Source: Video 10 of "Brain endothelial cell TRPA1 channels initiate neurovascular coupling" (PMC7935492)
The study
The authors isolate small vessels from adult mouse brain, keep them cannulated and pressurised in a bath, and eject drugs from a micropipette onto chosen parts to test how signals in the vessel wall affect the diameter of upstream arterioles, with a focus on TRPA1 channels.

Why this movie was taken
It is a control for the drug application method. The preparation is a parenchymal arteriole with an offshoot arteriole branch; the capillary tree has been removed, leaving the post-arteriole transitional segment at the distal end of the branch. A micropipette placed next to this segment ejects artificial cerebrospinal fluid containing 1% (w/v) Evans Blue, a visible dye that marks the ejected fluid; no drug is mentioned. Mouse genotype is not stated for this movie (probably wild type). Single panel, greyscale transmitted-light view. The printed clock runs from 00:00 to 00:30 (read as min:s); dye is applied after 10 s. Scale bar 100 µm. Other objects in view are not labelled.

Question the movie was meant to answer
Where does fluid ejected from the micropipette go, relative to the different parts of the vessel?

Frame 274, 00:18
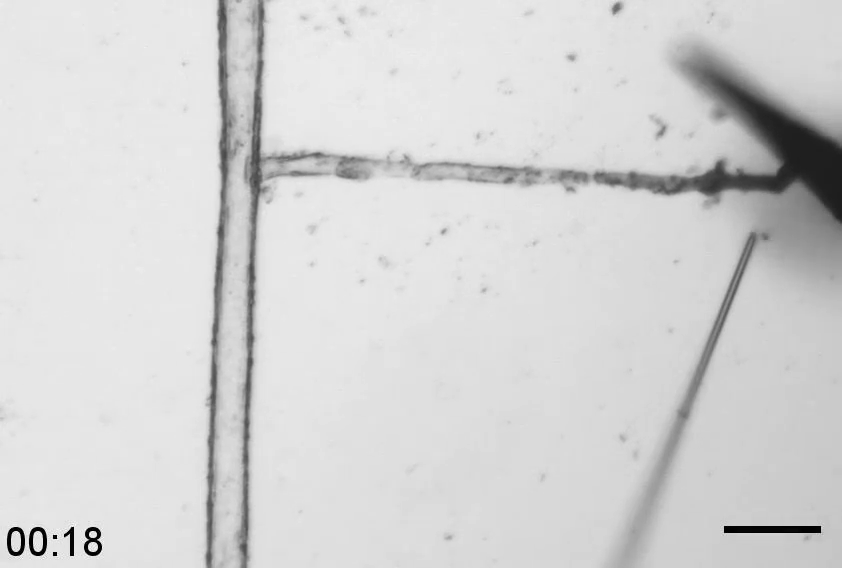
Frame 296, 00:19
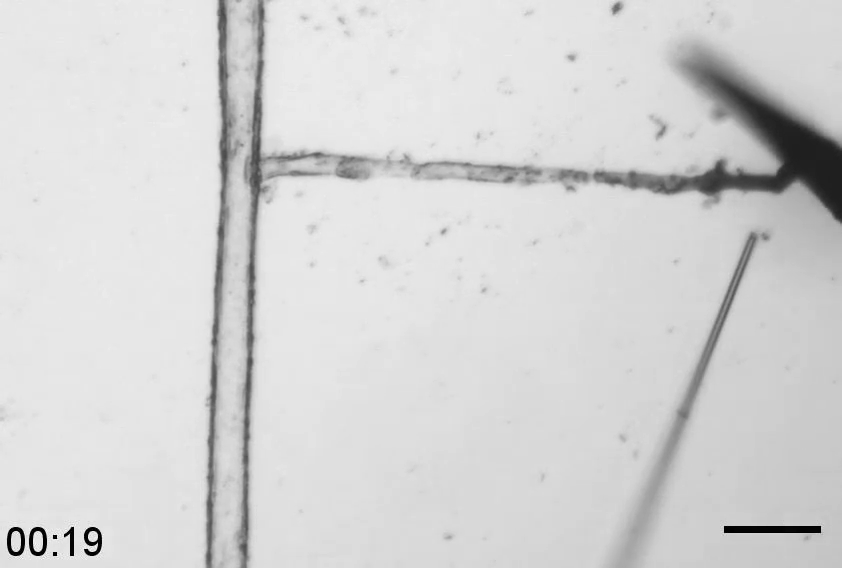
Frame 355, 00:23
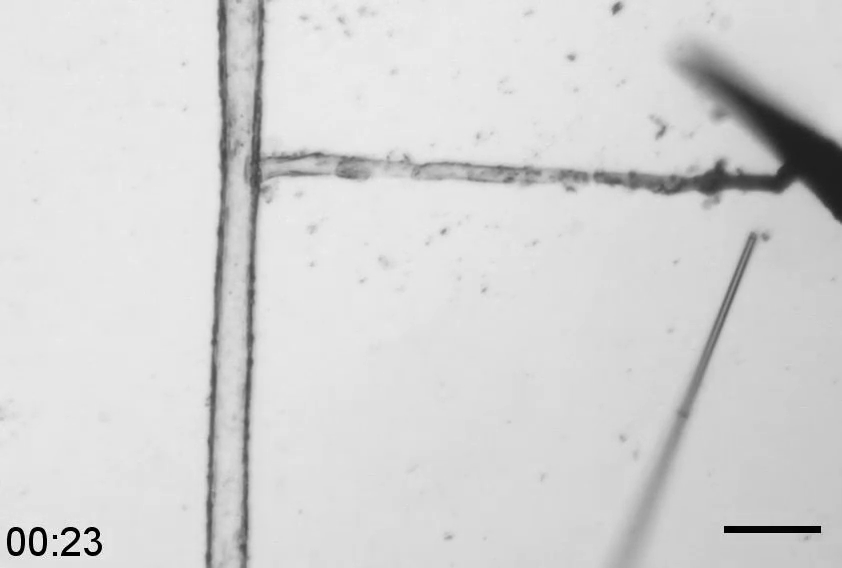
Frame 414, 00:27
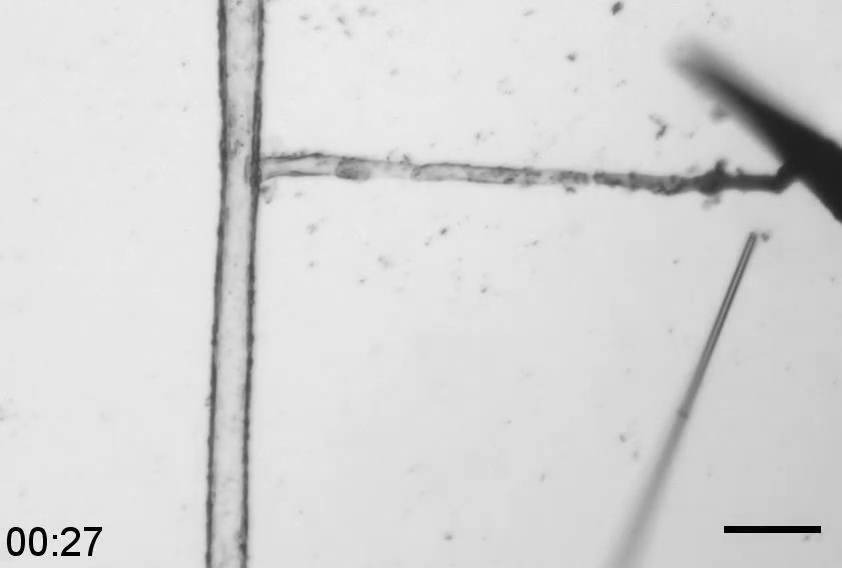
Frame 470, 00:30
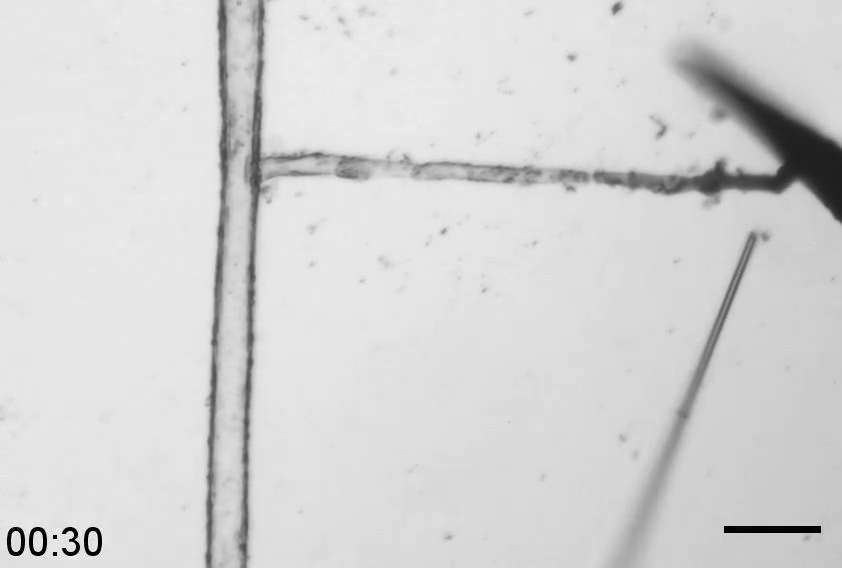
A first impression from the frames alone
The transitional segment releases its dye over roughly ten seconds or more, although the bath clears in about two. Seen: the bath beside the segment is almost clear by 00:19, but the segment stays darker than before ejection. The notes give about 20% less transmitted light at 00:19, 14% at 00:23, 11% at 00:27 and 9% at 00:30. Converted to absorbance, this is a slow decline with a time constant of roughly 10-15 s (my estimate from four rounded values, the first still including some bath dye). Inference: the segment has a sheltered or binding compartment, such as basement membrane, surface protein, adherent debris or damaged cells. A drug that partitioned the same way would outlast its seven-second pulse, and its release would overlap the period when conducted dilations peak, so the timing of a dilation need not follow the timing of ejection. Drug retention is not shown here, since Evans Blue binds protein strongly.

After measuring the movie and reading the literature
Blue dye lingers in the dosed vessel tip
After a seven-second puff of blue dye, the surrounding fluid clears within a few seconds, but in the one vessel filmed the exposed end stays stained and pales only slowly over the remaining twelve seconds, possibly because this dye sticks to tissue.

What cannot be tested comes first. One vessel was filmed once, with one dye, in grey, for 12 s after washout. No non-binding tracer, depth imaging or viability stain exists, so the cause of the effect is inferred.

The effect itself is real. When ejection stops, the fluid beside the vessel clears with a time constant below 2 s, but the vessel end that lay in the plume stays darker: 19% less light at 00:19, and 13%, 11% and 9% at 00:23, 00:27 and 00:30, as the first reader said. After correcting for motion and bath dye, 9 of 9 positions along the exposed vessel still hold dye at the end and are still fading, against 0 of 15 unexposed positions; three at the edge are intermediate. The pipette tip, in the same plume, returns to baseline. Of three non-tissue objects two clear and one, debris touching the segment, is equivocal. Movement of half a pixel does not explain it.

Net of bath dye, the fade takes about 19-21 s if it goes to zero, rather slower than the 10-15 s first proposed. A faster fade onto a lasting stain fits too. The tissue also loads gradually during the pulse, but much of the neighbouring fluid darkens as well, so slow loading is only suggestive.

The other dye movie shows retention in the capillary tree, less cleanly (1 of 1). A drug movie without dye shows no darkening.

The likeliest cause is that Evans Blue sticks to or enters tissue. It binds albumin strongly and stains damaged cells (PMC5937594), and free dye should leave so thin a column in under a second (my estimate). Against damage as the main site, the positions nearest the holder retain least. Dye trapped in the lumen remains possible; the flat cross-profile does not decide, though nothing spreads upstream.

The step to drugs is unsupported. In one set of traces, dilations to K+, 4-HNE and AITC last about equally long, and the AITC dilation in Video 2 is over by about 30 s. This is indirect.

The paper reports only that dye was localized, and that stands; none of the six figures opened for this preparation plots dye. What is new is a washout number for a dye already known to stick. Its use is practical: Evans Blue shows where ejected fluid goes, not how long a drug stays.

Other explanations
1. Dye trapped in the lumen or a closed pocket at the pinned end, about 18%. For: blocked tube; flat cross-profile allows it. Against: no upstream spread (A <= 0.007 at x 640-672); the attached clump also retains. Not excluded.
2. Sheltered extracellular space without binding, about 10%. For: washout can be slow without affinity. Against: my diffusion estimate, and nearby loose debris mostly clears (one piece equivocal).
3. Movement, focus, glare or display scaling, about 5%. For: 0.4 px shift, and segment 0.3-0.6 px wider; it could contribute to the small constant residue. Against: shift is constant after about 23 s while 9 of 9 columns keep falling; survives motion correction; unexposed vessel flat; upstream sharpness nearly unchanged.
4. Contraction making tissue denser, about 2%. Against: confined to the plume; segment does not narrow.
The drug extension is not supported, though not tested directly: in the single Fig 6B trace set, dilations to KCl, 4-HNE and AITC all last about 25-32 s by eye; the AITC dilation in Video 2 is over by about 30 s on the clock. Vessel response kinetics could hide some retention.

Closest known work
Nearest: PMC5937594 (opened at passages), Evans Blue review. Same: strong albumin binding, entry into and persistence in damaged cells, rapid ex vivo staining of vascular bed. What is left as new: only a seconds-scale washout number in one superfused brain microvessel.
PMC5215486 (opened at passages): cannulated skeletal-muscle arterioles, pulse-ejected agonist with carboxyfluorescein, diameter and fluorescence plotted. Same: tracer check of delivery. Differs: other dye; wall retention not discussed in passages read.
PMC9225307 (opened at passages): capillary-arteriole preparation with 150 kDa TRITC-dextran in ejected solution; no retention reported in passages read.
PMC8414797 (opened at passages): same preparation, drug restriction checked functionally.
PMC3702610 (opened at passages): Evans Blue binds albumin, fluorescein stays free; in vivo.
PMC5404963 (Longden 2017) could not be opened.

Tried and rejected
- Duplicate frames, illumination drift: none.
- Motion: corrected, signal remains.
- Black level: changes size, not result.
- Slow loading as proof of a slow compartment: withdrawn as proof, since bath beside the lump and above the core also rises. The two-compartment BIC preference uses approximate local bath and is descriptive only.
- 'All non-tissue objects clear': narrowed to 2 of 3.
- Damage at the pinned end as main site: not supported by the axial profile.
- Permanent stain versus slow release: undecided.
- Upstream spread: not seen.
- Video 1 net tau: not usable.

